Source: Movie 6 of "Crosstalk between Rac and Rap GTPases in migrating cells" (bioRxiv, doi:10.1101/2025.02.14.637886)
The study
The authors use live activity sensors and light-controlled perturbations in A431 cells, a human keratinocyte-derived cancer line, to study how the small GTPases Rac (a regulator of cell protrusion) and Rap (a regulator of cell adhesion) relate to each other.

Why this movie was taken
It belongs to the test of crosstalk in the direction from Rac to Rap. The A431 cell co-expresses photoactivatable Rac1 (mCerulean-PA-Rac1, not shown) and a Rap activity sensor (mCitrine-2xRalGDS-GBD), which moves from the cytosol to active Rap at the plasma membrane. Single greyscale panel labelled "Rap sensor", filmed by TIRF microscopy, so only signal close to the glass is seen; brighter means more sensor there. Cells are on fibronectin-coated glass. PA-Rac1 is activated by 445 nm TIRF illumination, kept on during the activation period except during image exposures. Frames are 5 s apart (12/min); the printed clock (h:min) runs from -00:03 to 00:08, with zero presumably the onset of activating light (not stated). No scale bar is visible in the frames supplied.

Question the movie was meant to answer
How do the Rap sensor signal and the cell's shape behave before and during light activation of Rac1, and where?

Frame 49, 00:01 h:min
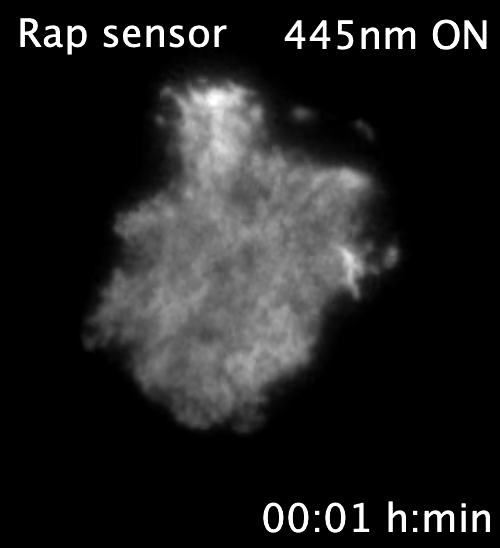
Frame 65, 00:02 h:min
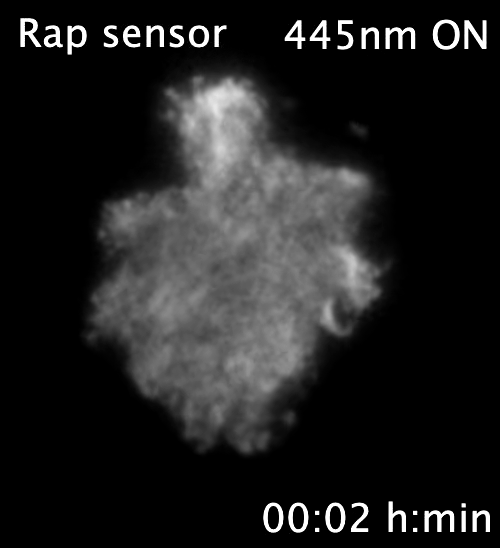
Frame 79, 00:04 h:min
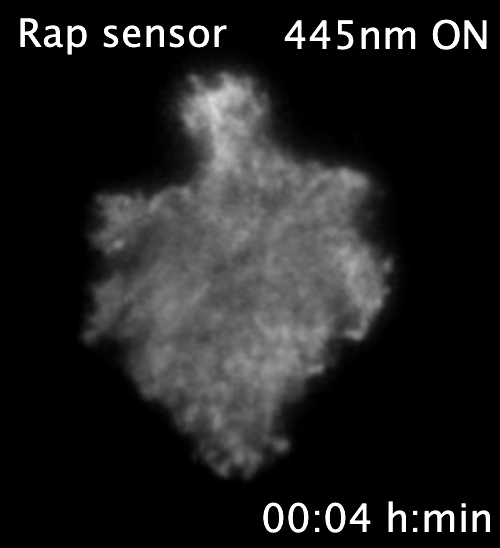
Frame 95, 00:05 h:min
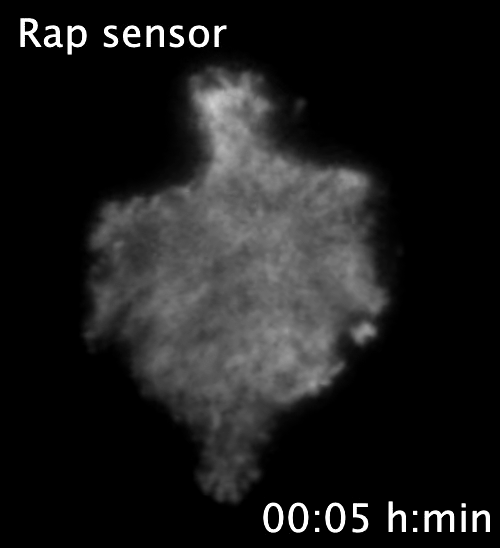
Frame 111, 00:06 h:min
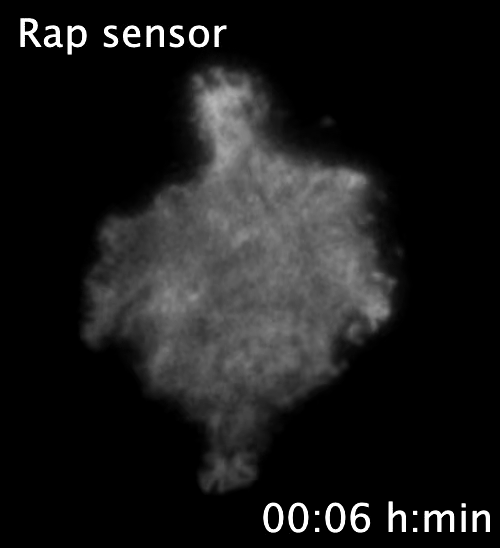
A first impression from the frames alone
A sensor-rich mark stays at the birth site of the light-period ruffle and outlasts the light by nearly four minutes. Seen: a streak appears about 40 s after light onset just behind the new tufts. It brightens through frame 66 while newer, dimmer membrane advances beyond it. A weaker, broader patch can then be followed at nearly the same place relative to the sensor-rich corner in frames 70-81, and it is still visible in frames 92, 103-110, 118 and 125-129, long after the 445 nm label has gone. The notes follow the outer crescent and pocket but do not mention that the original site stays enriched. Known: PA-Rac1 should re-close soon in the dark, and a cytosolic sensor exchanges freely, so lasting enrichment needs a lasting binding site or lasting geometry. Inference: the old margin, rather than the moving tip, may hold active Rap, for example at adhesions assembled when the ruffle landed, giving a spatial memory of Rac activation. A persistent fold or closer ventral contact is the main alternative.

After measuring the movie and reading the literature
A bright spot outlasts the light-triggered ruffle
In one cell, a small patch bright for the Rap sensor formed at the old border when light switched on the protrusion protein Rac and stayed, fainter, for the four minutes filmed after the light; only one of four such border sites lasted, a similar one formed before the light, and the movie cannot tell Rap activity from a fold or closer contact.

The tests that would settle this cannot be run: the movie has no membrane or volume channel, no binding-dead sensor and no adhesion marker. What follows separates what is seen from what is untested, and concerns one cell.

Seen: soon after the 445 nm label appears, a small ruffle forms on the right margin, and a thin sensor-rich streak is left at its base, separated from the outer crescent by a dark gap. Relative to the cell median the site rises from 0.61 before light to 1.75 in frames 45-66, starts to fall while the light is on, and holds 1.4-1.5 for the 245 s filmed after light-off. It stays in place while the edge advances, and its fine pattern still correlates 0.65 with the original streak at the end, against -0.15 just before light. The observation is real.

A count then narrows its meaning. Of four margin sites that brightened under light, only this one was still bright at the end; the other three fell to 0.95-1.01. Of two sites that brightened before light, one was still at 1.29 at the end. So a lasting mark is neither the rule for light-born sites nor special to light. Stationary texture is ordinary in this cell, with pattern correlation 0.64 over 550 s, and other fixed spots have equal or higher contrast. Part of the rise is recovered contact, since the site was brighter, at 0.83-0.95, in frames 1-9.

Untested: why it lasts. The streak-and-gap shape suits a fold or a patch closer to the glass (about 50%), and PA-Rac1 ruffles in another cell type lift off and collapse into bright folds. A control sensor shows a few stable bright spots too. Ordinary prolonged Rap activity is almost as likely (about 37%): in Movies 2 and 3 the Rap sensor stays above a volume marker at fixed places for minutes after spontaneous protrusion, though the control ratio also rises with time. A Rac-caused adhesion memory is about 10%.

The paper already shows prolonged Rap after spontaneous protrusion (Figs 2f, 3a, 4c). It describes this cell as showing no Rap enrichment in PA-Rac1 lamellipodia, from a kymograph through the bottom protrusion and whole-area means. Most of the cell agrees: newly covered area has a median of 0.99. What is left as new is a single unreported local exception, modest in interest.

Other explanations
1. Ordinary prolonged Rap-GTP at a protrusion site, as the paper describes for spontaneous protrusions: about 37%. For: Movies 2 and 3 sensor/volume ratio at fixed newly covered pixels stays high (Movie 2 2.34 at coverage, 2.88 at 60 s, 2.23 at 240 s; Movie 3 Rap 1.62, 1.85, 1.97), and a margin site born before the light behaves alike (0.62 to 1.5, still 1.29 at the end). Against: the control sensor ratio also rises after coverage (0.60 to 1.05), so part is geometry; an earlier version of the measure with a different mask showed Movie 3 Rap falling, 3.48 to 3.00 at 240 s, so the slope is method-dependent.
2. A Rac-caused spatial memory held by Rap at adhesions (the reader's specific claim): about 10%, within rival 1. Against: 3 of 4 light-born sites fell to 0.95-1.01 by frames 116-129, and 1 of 2 pre-light sites lasted without light; the paper's average over 42 cells shows no rise (Fig. 3g-h); newly covered area median is 0.99.
3. Spontaneous, Rap-rich protrusion coinciding with the light: about 10-15% as to trigger, overlapping the above; no light-only control.
4. Residual active PA-Rac1: under 5%; no step at light-off, and PA-Rac1 lamellipodia in PC-3 cells promptly recede.
5. Drift, bleaching, saturation or an unrelated late spot: under 3%.

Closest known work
Nearest: the source preprint 10.1101/2025.02.14.637886 (opened): same sensor and cell line, prolonged Rap after spontaneous protrusion. Left as new: one stationary sensor-bright mark after a PA-Rac1-period ruffle, in a cell described as unenriched.
PMC8042924 (opened, passages): PA-Rac1 ruffles lift off lamellipodia and fold into bright compact structures after light-off; RPE1, dorsal, no Rap sensor.
PMC4029798 (opened, passages): PA-Rac1 lamellipodia in PC-3 promptly recede after light; no Rap.
PMC11928058 (opened, passages): light-driven talin recruitment activates Rap1, with Rap-GTP in protrusions on fibronectin; a possible adhesion route, but no Rac trigger and fixed cells for localisation.
PMC4589889 (opened, passages): MRL protein-talin-integrin complexes at moving protrusion tips; not a fixed rear mark.
PMC10724141 (not opened, abstract in search): Rac activity tightly coupled to protrusion.
Seven searches returned no fixed Rap mark left by PA-Rac1; this covers openly licensed titles and abstracts only.

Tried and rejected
Late patch as an unrelated spot: rejected. Step at light-off: none clear. Persistence as a rule for light-born sites: rejected, 1 of 4. Light as a requirement for lasting margin marks: not supported, 1 of 2 pre-light sites lasted; after light 4 small sites rose but the movie ends too soon to judge them. 'No other light-period site is as bright': rejected as worded; a lower-right spot reached 1.52 in frames 91-100 before falling to 1.14. Movie 2 age curve at 360-480 s in a check discarded for near-zero denominators, redone in a check. First kymograph script ran out of memory. Movie 2 volume hot-spot values not used (retracting areas, max 5.46); its Rap-sensor hot spots (0.89%) are no commoner than in this cell. Movie 4 ratio is Rap over Rac, no volume marker, so not counted.

